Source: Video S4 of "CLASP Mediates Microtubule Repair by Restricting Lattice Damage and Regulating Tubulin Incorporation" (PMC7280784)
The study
The authors use purified proteins in vitro (no cells) to test whether CLASP2α, a microtubule-associated protein, or its fragment TOG2-S affects damaged microtubule lattices.

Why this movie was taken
It is the assay with Taxol-stabilized microtubules. Rhodamine-labelled porcine brain tubulin microtubules (magenta) are attached to glass and kept for 1.5 min in buffer without Taxol or tubulin, to promote lattice defects. They then get 5 µM HiLyte 488-labelled tubulin (green) for 10 min, followed by a wash with 25% glycerol, which removes free green tubulin and prevents depolymerization. Three panels: top, tubulin alone; middle, with 30 nM mCherry-CLASP2α; bottom, with 30 nM mCherry-TOG2-S. The mCherry proteins have no separate colour mentioned in the caption. Printed text gives the solution step; numbers or an asterisk mark sites picked by the authors. TIRF microscopy at 30°C, one frame every 2 s; printed clock 0 to 25 min. Scale bar 2 µm.

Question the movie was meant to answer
What happens to the magenta microtubules during the wash, where, if anywhere, does green tubulin appear on them, and do the three conditions differ?

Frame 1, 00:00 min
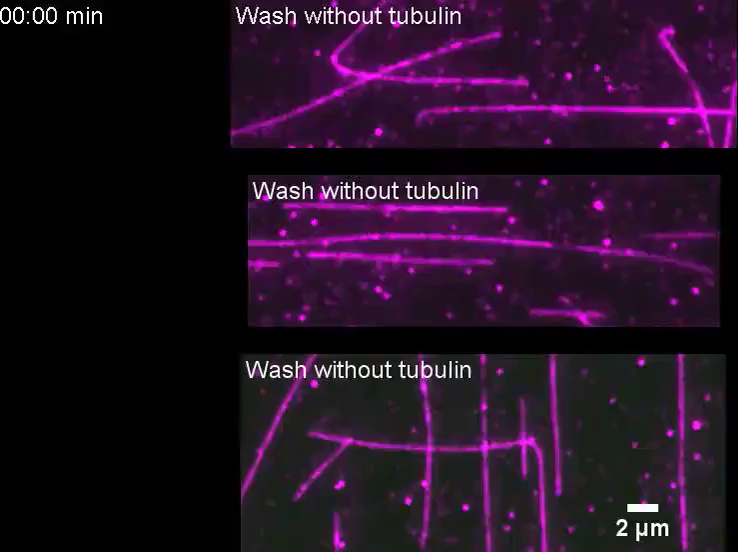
Each microtubule here is a hollow tube of αβ-tubulin dimers, stacked head to tail into protofilaments that bond side by side. Dimers normally join and leave mainly at the ends. After GTP hydrolysis the lattice is strained, and Taxol holds it together by strengthening contacts between dimers. With both Taxol and free tubulin withdrawn, drug should gradually dissociate and dimers can be lost with nothing to replace them, at the ends and probably also at weak points along the shaft, such as dislocations where protofilament number changes. The experiment asks whether fresh HiLyte 488-tubulin can then enter such damage, alone or with CLASP2α or its fragment TOG2-S. CLASPs suppress catastrophe and promote rescue; unlike polymerase TOG domains, CLASP2's TOG-like domains do not bind free tubulin, but TOG2 stabilizes growing ends, including incomplete ones (PMC6035287).

The wash has just begun, and the rhodamine lattices are still long and mostly continuous in all three conditions, with no HiLyte 488-tubulin on them. They are not uniform, though: one long microtubule in the CLASP2α chamber and one crossing filament in the TOG2-S chamber each fade almost to background over 1–2 µm. Those could be existing gaps, filaments lying end to end, or stretches lifted out of the TIRF field. A microtubule in the tubulin-alone chamber bends sharply, which probably strains its lattice. These are baseline features, so no difference can yet be credited to either protein.

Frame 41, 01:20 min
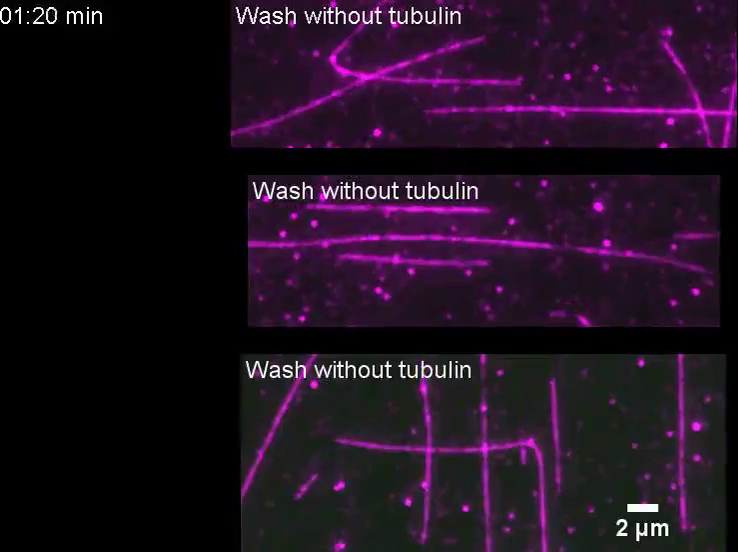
The microtubules are losing tubulin mainly from their ends, as expected when no free dimers can replace those that leave. In all three chambers, ends retreat gradually, many by 1–2 µm in 80 s. Short filaments are nearly consumed, including one below the long microtubule in the CLASP2α chamber and two in the TOG2-S chamber. This is roughly tenfold slower than typical catastrophic shrinkage of drug-free microtubules, so residual Taxol probably still holds the lattice together. The two ends of one filament often shorten unequally, probably reflecting plus- and minus-end differences, though polarity is unmarked.

Shafts remain largely continuous, with no clear new break, but TIRF could miss the loss of a few dimers. The faint stretch in the CLASP2α chamber persists without its edges retreating noticeably, which weakens, but does not exclude, the idea of two exposed ends there. No HiLyte 488-tubulin is present, and the similar shortening shows no clear difference between conditions.

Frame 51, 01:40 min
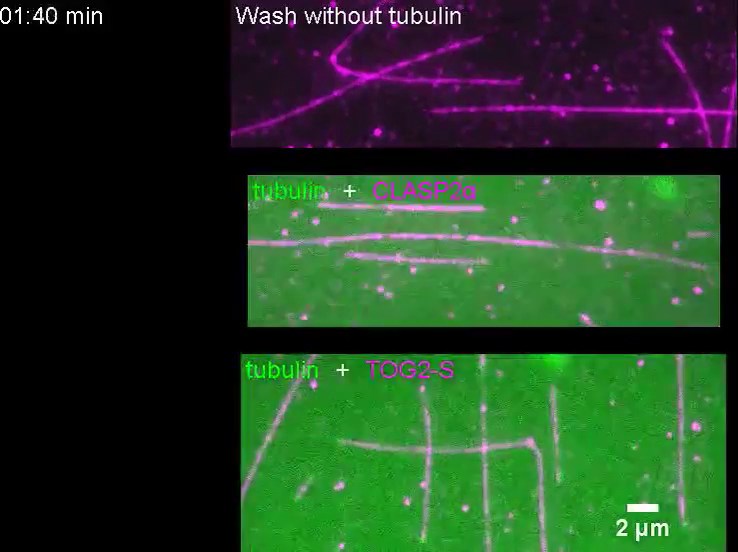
The microtubules with CLASP2α and TOG2-S now have a supply of new dimers: HiLyte 488-tubulin floods both chambers, TOG2-S slightly earlier, while the tubulin-alone chamber is still in the wash. Up to this point, lattices were still losing tubulin at their ends, some by 0.5–0.8 µm in 20 s. The small stub beside the sharp bend in the TOG2-S chamber disappeared just before the tubulin signal rose, probably by disassembly, though detachment is possible.

The pale lattices do not yet show incorporation. Free HiLyte 488-tubulin fills the TIRF field and adds to the rhodamine signal along whole shafts, and I see no distinct new segment at ends or along shafts. The faint stretch in the CLASP2α chamber remains. mCherry probably shares the rhodamine channel, so that signal may now include bound protein as well as lattice. With only seconds of exposure, and one chamber still without tubulin, the conditions cannot yet be compared for repair.

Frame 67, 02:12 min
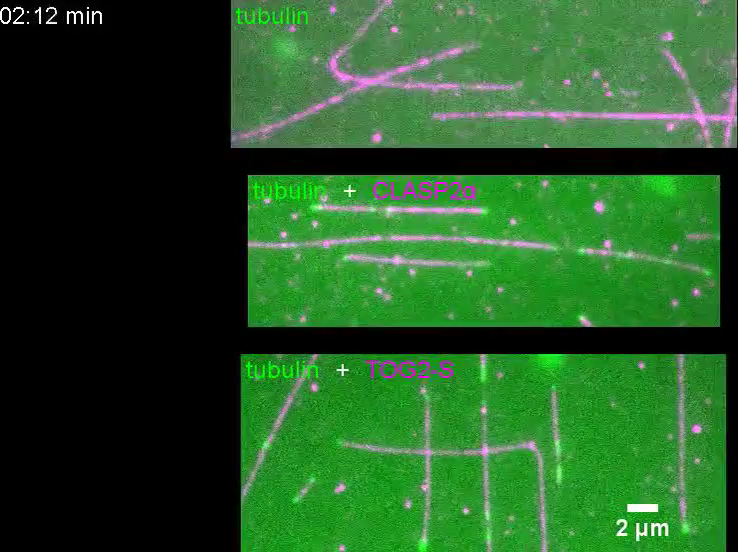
The lattices with CLASP2α and TOG2-S are now taking up fresh dimers. HiLyte 488-tubulin is concentrated at several ends, including both tips of the short TOG2-S fragment, and these ends no longer retreat noticeably. Removing free dimers had favoured net loss; their return probably tips the balance toward addition.

Tubulin also marks sites along shafts, such as patches about 1 µm long near the lower end of a short TOG2-S microtubule and a spot on the upper CLASP2α microtubule, where rhodamine is weak. Dimers probably enter damaged lattice there, though regrowth from ends exposed by a full break, or tubulin held by bound protein, could look similar.

The faint stretch in the CLASP2α chamber is now a clear gap of roughly 1.5 µm, with new tubulin on at least one edge. My earlier doubt about exposed ends there now looks wrong. The faint stretch on the TOG2-S crossing filament is also a site of assembly: about 1 µm of new tubulin already extends into it from one edge, leaving roughly 1.3 µm open.

The tubulin-alone lattices show no clear incorporation, but received tubulin only seconds ago, so the conditions still cannot be compared.

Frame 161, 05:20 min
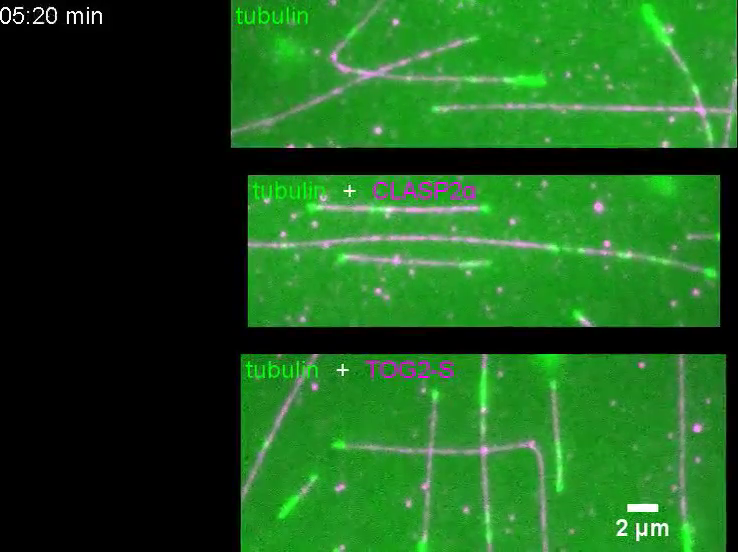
Free HiLyte 488-tubulin now sustains net assembly in all three chambers, but new polymer can still fall apart. Without CLASP, two ends build thick extensions of about 2–3 µm. The central one lost about 0.9 µm between about 04:12 and 04:24, near 5 µm per min, then regrew before shrinkage reached the rhodamine lattice. This brief catastrophe and rescue is dynamic instability, probably loss and recovery of a GTP cap in polymer grown without Taxol. No similar retreat is visible at the CLASP2α or TOG2-S ends, but one event proves no protection. CLASP2α ends add caps below about 1 µm, while some TOG2-S ends reach about 1.5 µm. That hints that CLASP2α limits growth; 30 nM is known to slow it about 1.4-fold (PMC6035287).

Along shafts, the 1.5 µm gap with CLASP2α changed little for about two minutes, then tubulin extended from its edges and now almost spans it. The faint stretch on the TOG2-S crossing filament filled sooner, mainly from one edge, and was bridged by about 03:00. The two patches near the lower end of the short TOG2-S microtubule have merged. All fit assembly from exposed lattice edges.

Tubulin alone also marks spots on one curved shaft, so incorporation needs neither protein; their effect may be on how completely damage is filled.

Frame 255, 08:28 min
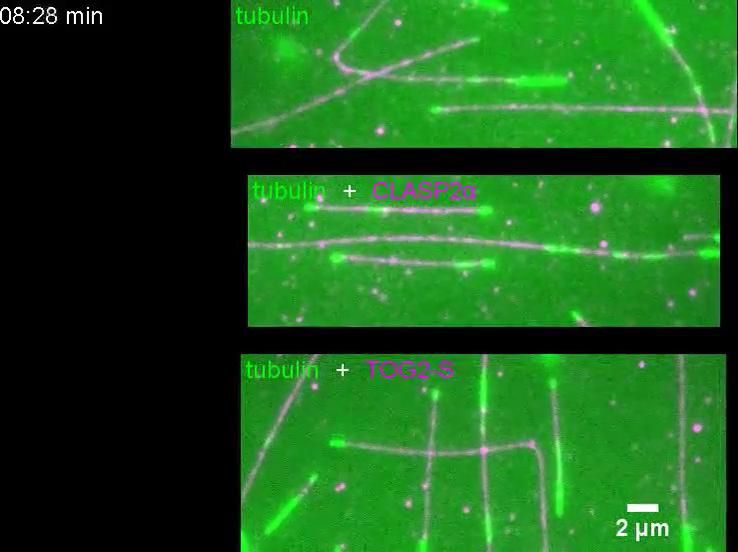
The microtubules are still in net assembly, but more slowly at some ends, and the damaged CLASP2α lattice now looks continuous. With tubulin alone, the central extension added about 1.2 µm in the first minute and a half and then only about 0.1–0.2 µm in nearly two minutes, perhaps as its tip became less favourable for addition. With TOG2-S, two lower ends gained about 1.5 µm each. The short CLASP2α filaments gained about 0.5 µm or less per end, and the long microtubule's far end extended its cap from about 0.8 µm to at least 1.2 µm, reaching the edge of the field. This still hints that full-length CLASP2α slows end growth, although the sample is small.

HiLyte 488-tubulin bridged the former CLASP2α gap by about 06:30, and two patches farther along the shaft strengthened but stayed separate. Late in the interval, the microtubule beyond the gap swung sideways by about 1.3 µm without visibly separating. The repair therefore probably provides a mechanical link, though some original protofilaments may remain there. With tubulin alone, shaft spots persist but spread little. Filled gaps must still survive tubulin removal.

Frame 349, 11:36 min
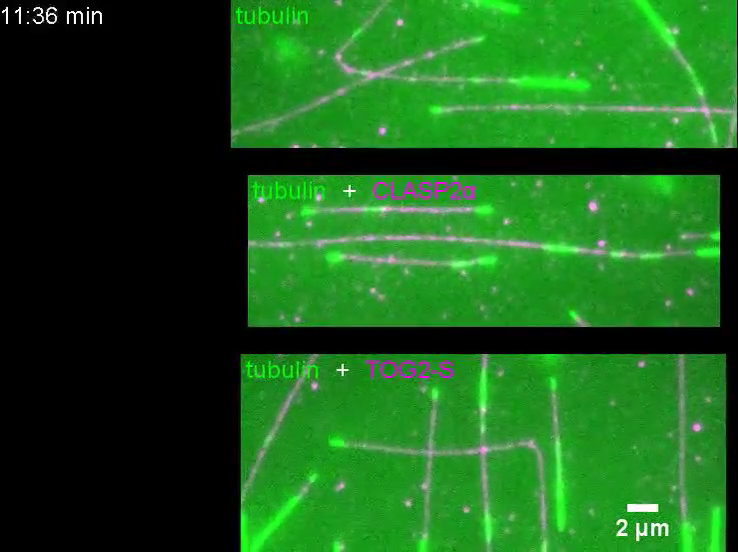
Polymerization continues in all three chambers, and now goes mainly into free ends rather than lattice repair. With tubulin alone, the central extension barely advanced for about a minute, then resumed, gaining roughly 1.4 µm. Its earlier slowing was therefore a reversible pause, perhaps a temporary change in tip structure, rather than lasting loss of a growth-competent end.

With TOG2-S, the lower end of the short fragment grew at least 1.5 µm, out of view, and its opposite end hardly moved, consistent with plus- and minus-end kinetics. A polymer made almost wholly of HiLyte 488-tubulin, its seed unseen, also entered from outside the field and reached nearly 3 µm over about 3 min, close to 0.9 µm per min.

CLASP2α ends with tips still in view changed by only about 0.3 µm or less, again consistent with restrained growth; the long microtubule's far tip lies at the edge of the field and cannot be judged. The bridged gap stays continuous, and the patches beyond it remain separate. Shaft sites elsewhere spread little; tubulin removal has yet to test their stability.

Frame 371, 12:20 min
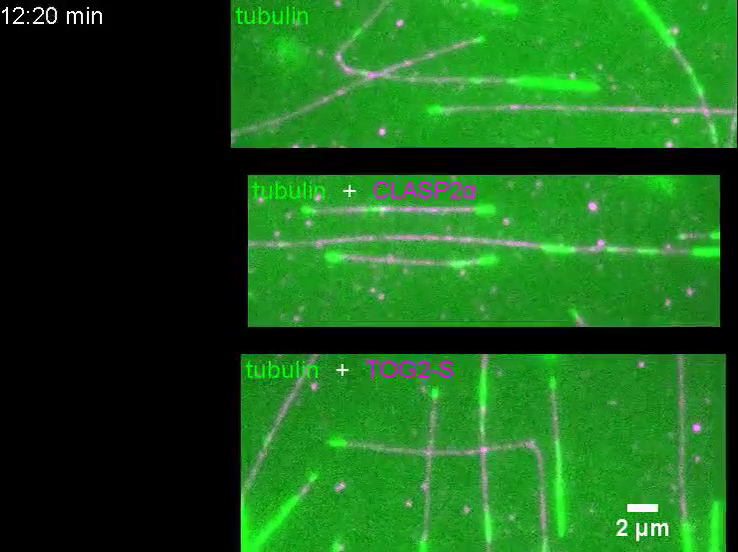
Net assembly continues where ends were already growing, and the repaired CLASP2α microtubule still behaves as one filament. Near 12:10 the stretch beyond its filled gap straightened by roughly 0.3 µm within a few seconds, far too fast for lattice growth. A slack segment probably shifted by thermal motion, flow or release of a surface contact. The HiLyte 488-tubulin bridge stayed continuous, again consistent with a mechanical link. The patches beyond it moved with the shaft, as expected if they are built into or bound to it, and remained separate.

With tubulin alone, the central extension gained about 0.6 µm in 44 s with no new pause. With TOG2-S, the lower end of one short microtubule added about 0.3–0.4 µm while its upper end hardly changed. CLASP2α ends gained at most about 0.2 µm, so apparent restraint persists. Free tubulin is still abundant, so the stability of filled sites remains untested.

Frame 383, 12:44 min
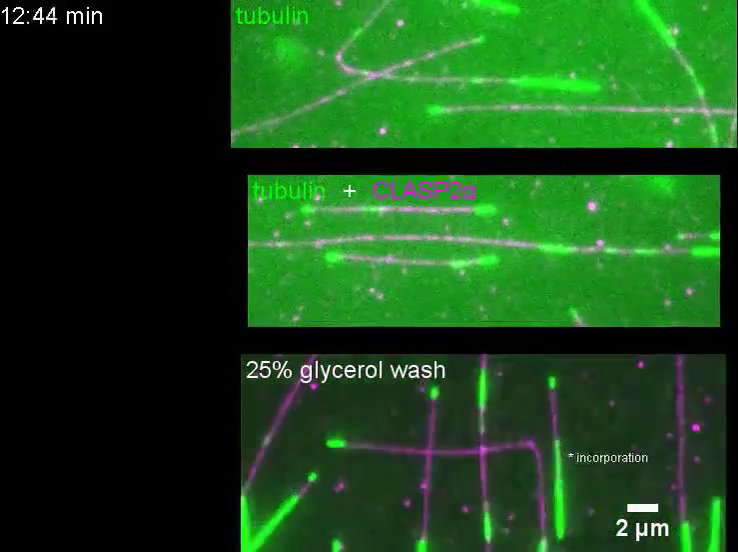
The tubulin taken up with TOG2-S is now shown to be retained by the microtubules rather than simply surrounding them. The 25% glycerol wash cleared free HiLyte 488-tubulin within about 8 s after 12:36, yet end caps and shaft patches remained in place, without visible shrinkage. This favours dimers held by lattice bonds, although tubulin tightly held by residual bound TOG2-S is not excluded.

Uptake is selective. The long bent microtubule keeps a cap at its free end, but its visible shaft, including the sharp bend, has no obvious patch, so curvature alone did not ensure incorporation. A crossing filament carries a patch of about 2.5 µm flanked by rhodamine lattice. At the authors' asterisk, new tubulin forms a continuous stretch of roughly 6 µm with little rhodamine, probably combining repair with end growth.

Glycerol stabilizes microtubules, so survival here is a weaker stability test than I implied. The other two chambers, still in free tubulin, hardly changed.

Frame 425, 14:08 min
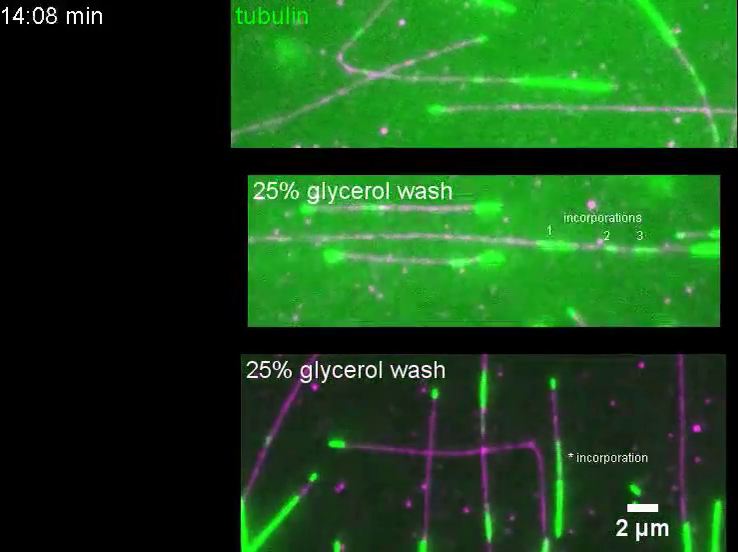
The TOG2-S lattices are holding their new dimers: through about 90 s of glycerol wash, end caps, shaft patches and the stretch at the asterisk neither shrink nor split. With almost no free HiLyte 488-tubulin left, this persistence fits built-in dimers with very slow loss, although glycerol itself suppresses disassembly. A short HiLyte 488-labelled piece, under 1 µm, appeared on the glass there by 12:56 and stayed. It probably drifted in as a fragment or small assembly and stuck, rather than growing in place after the wash.

With tubulin alone, the central extension gained about 1 µm, close to its recent rate, while shaft spots barely changed.

The CLASP2α wash is marked from about 13:52, but free tubulin has not yet cleared. The filled gap and two patches beyond it, numbered 1–3 by the authors, persist as separate sites, yet their retention is still untested. The caps look broader, but so does the whole image, so I would not read this as growth.

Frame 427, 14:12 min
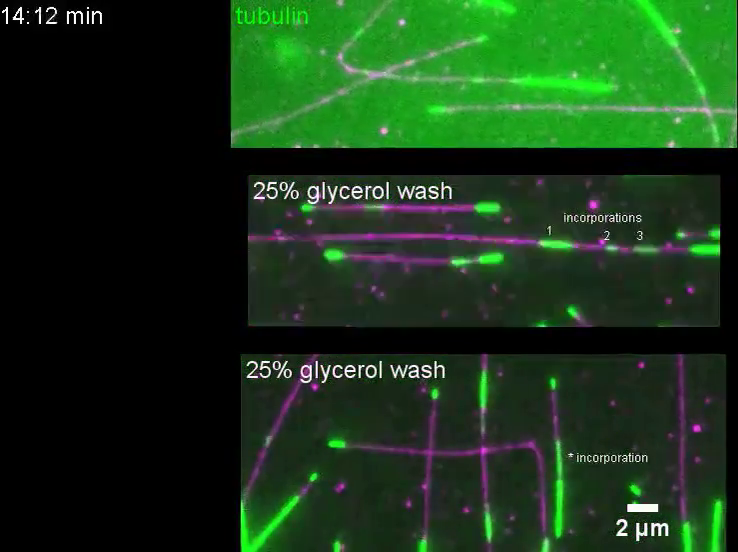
The CLASP2α lattices keep the dimers they took up: free HiLyte 488-tubulin cleared within these 4 s, yet sites 1-3 and the end caps stayed in place. Dimers merely diffusing nearby would have left with the solution, so most are probably bonded into the lattice, though some could still be held by bound CLASP2α. Four seconds in stabilizing glycerol is only a first test of durability.

With the background gone, the sites differ. Site 1, the former gap, is about 2 µm of strong new tubulin with little rhodamine, as expected where lattice was lost across most of the tube. Sites 2 and 3 are paler and appear mixed with rhodamine, suggesting that new dimers replaced only some protofilaments. The shaft on the other side of site 1 has no obvious patch, so uptake was local. Caps on the short filaments now look compact, about 0.7–1.7 µm, confirming that their broadening was not growth. The far end of the long microtubule carries a longer cap, nearly 2 µm within the field, so CLASP2α did not hold every end to a short extension.

The tubulin-alone microtubules, still in free tubulin, and the washed TOG2-S lattices did not visibly change.

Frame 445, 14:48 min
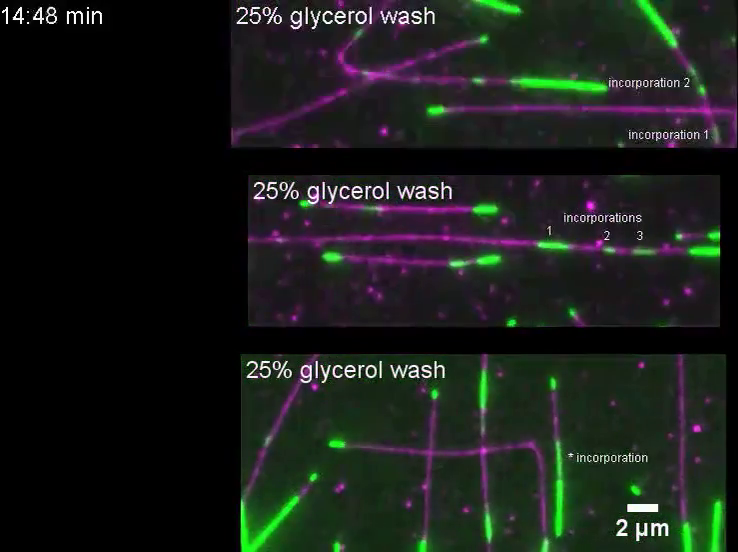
The tubulin-alone lattices also keep the dimers they took up, so neither protein is needed for incorporation or for retention over these first seconds of wash. Free HiLyte 488-tubulin thinned from about 14:24 and was nearly gone by 14:48, leaving end caps, the central extension and several shaft sites. The authors' sites 1 and 2 both appear to lie on the curved shaft; a spot also remains behind the central extension.

Most of these shaft sites are pale or about 1 µm or less, probably defects filled in only some protofilaments. One stretch on the curved shaft, including site 2, runs for about 2 µm, but all except a bright spot at one end is pale. They look weaker than strong site 1 with CLASP2α and the long stretches with TOG2-S, but initial damage differed and filaments are few. The long straight microtubule has no obvious shaft patch, so uptake again seems confined to local defects.

The central extension now looks slender, so much of the breadth I attributed to sheets or several polymers was probably optical. CLASP2α and TOG2-S sites did not visibly change, extending their stability in glycerol.

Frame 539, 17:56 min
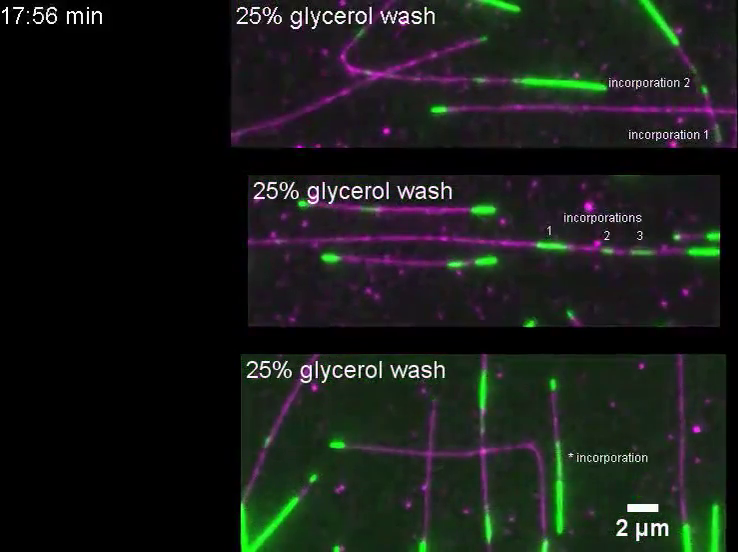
The microtubules are losing new tubulin slowly from some exposed ends, and perhaps from weakly filled shaft sites too. With TOG2-S, the roughly 0.5 µm cap on the upper end of one short microtubule dwindled over about 3 min and is gone, leaving a rhodamine end close to where the cap began. The loose HiLyte 488-tubulin piece also shrank and vanished, which suggests disassembly more than sudden detachment. With tubulin alone, the cap on the diagonal microtubule is now a faint remnant. So glycerol slows dimer loss without abolishing it, and with no free dimers, losses are not replaced.

Sites 1-3 with CLASP2α and the TOG2-S stretch at the asterisk persist, about 85–95% as bright as before, probably helped by flanking lattice. The tubulin-alone sites hold less evenly: the pale stretch beside site 2 lost roughly half its signal, and site 2 and the spot behind the central extension about a quarter, while site 1 barely dimmed. Bleaching alone should not vary so much within one field, so dimers may be leaving incompletely filled defects. CLASP2α caps barely changed, although many caps elsewhere also survive, so protection by residual CLASP2α is unproven.

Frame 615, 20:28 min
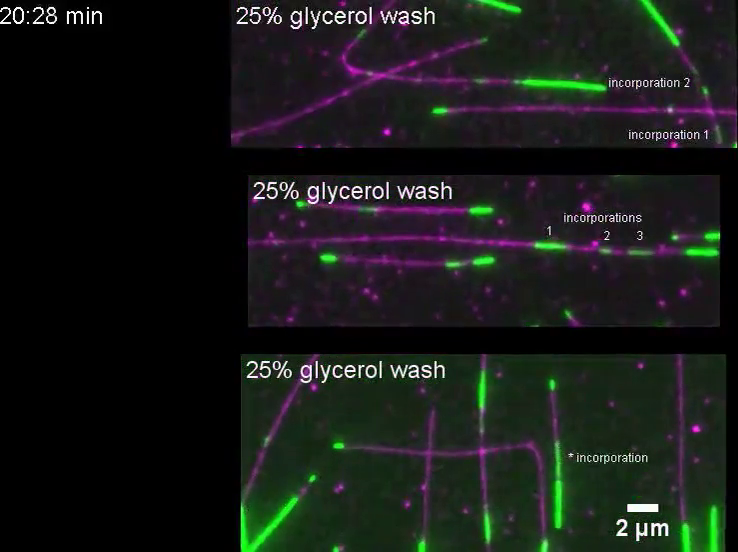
The lattice with TOG2-S is now being lost beyond a vanished cap. On the short microtubule whose upper cap disappeared earlier, the exposed rhodamine end retreated another 0.6–0.7 µm over 2.5 min. Loss of new tubulin therefore continues into old lattice, slowly and steadily rather than as a fast catastrophe, probably because glycerol strengthens dimer contacts. The bent microtubule's cap and the lower end beneath the asterisk also shortened by about 0.3–0.4 µm. CLASP2α caps and the central tubulin-alone extension keep nearly the same length, but different filaments and end polarities prevent a conclusion about protection.

Sites 1–3 with CLASP2α and the asterisk stretch remain unbroken, keeping about 80–95% of their signal since the wash, which supports slower loss from enclosed lattice than from ends. With tubulin alone, both numbered sites remain, but site 2 and the spot behind the extension have fallen to about 60%. Dimers are probably leaving these small, partly filled sites, though bleaching contributes.

With tubulin alone, a new HiLyte 488 spot appeared on the long straight shaft by about 18:52 and stayed. Free tubulin had already gone, so this is probably a drifting oligomer or fragment that stuck, not repair. It warns that a labelled spot alone does not prove incorporation.

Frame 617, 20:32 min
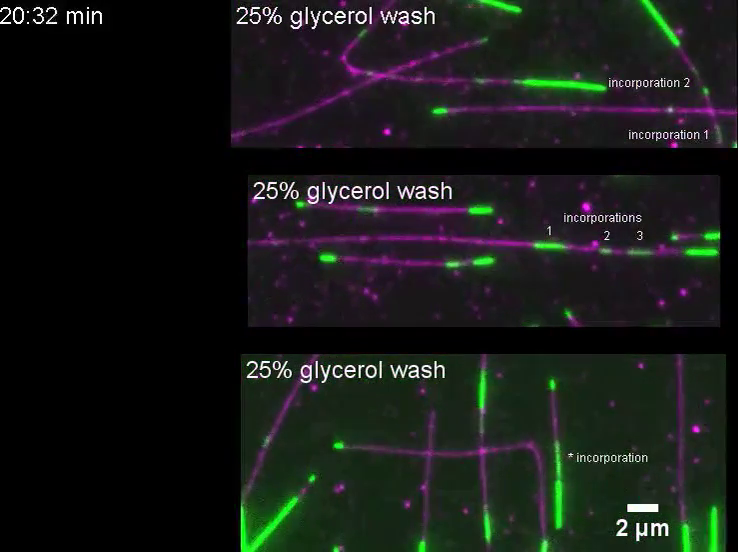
The microtubules did not visibly change over these 4 s: end caps, CLASP2α sites 1–3, the TOG2-S stretch at the asterisk and the tubulin-alone shaft sites all keep their length and position. This doesn't mean that disassembly has stopped. At the recent rate of the uncapped TOG2-S end, about 0.26 µm per min, a 13-protofilament lattice would lose only about 30 dimers, or some 20 nm, in this time, well below what TIRF resolves. The result does rule out a fast catastrophe at any visible end, as expected if glycerol is still strengthening dimer contacts.

On the lower short CLASP2α microtubule, an inner HiLyte 488-tubulin patch and the end cap stay aligned across a short stretch with very little rhodamine. They are probably still joined by a thin lattice of few protofilaments, though two separately surface-bound pieces could look the same.

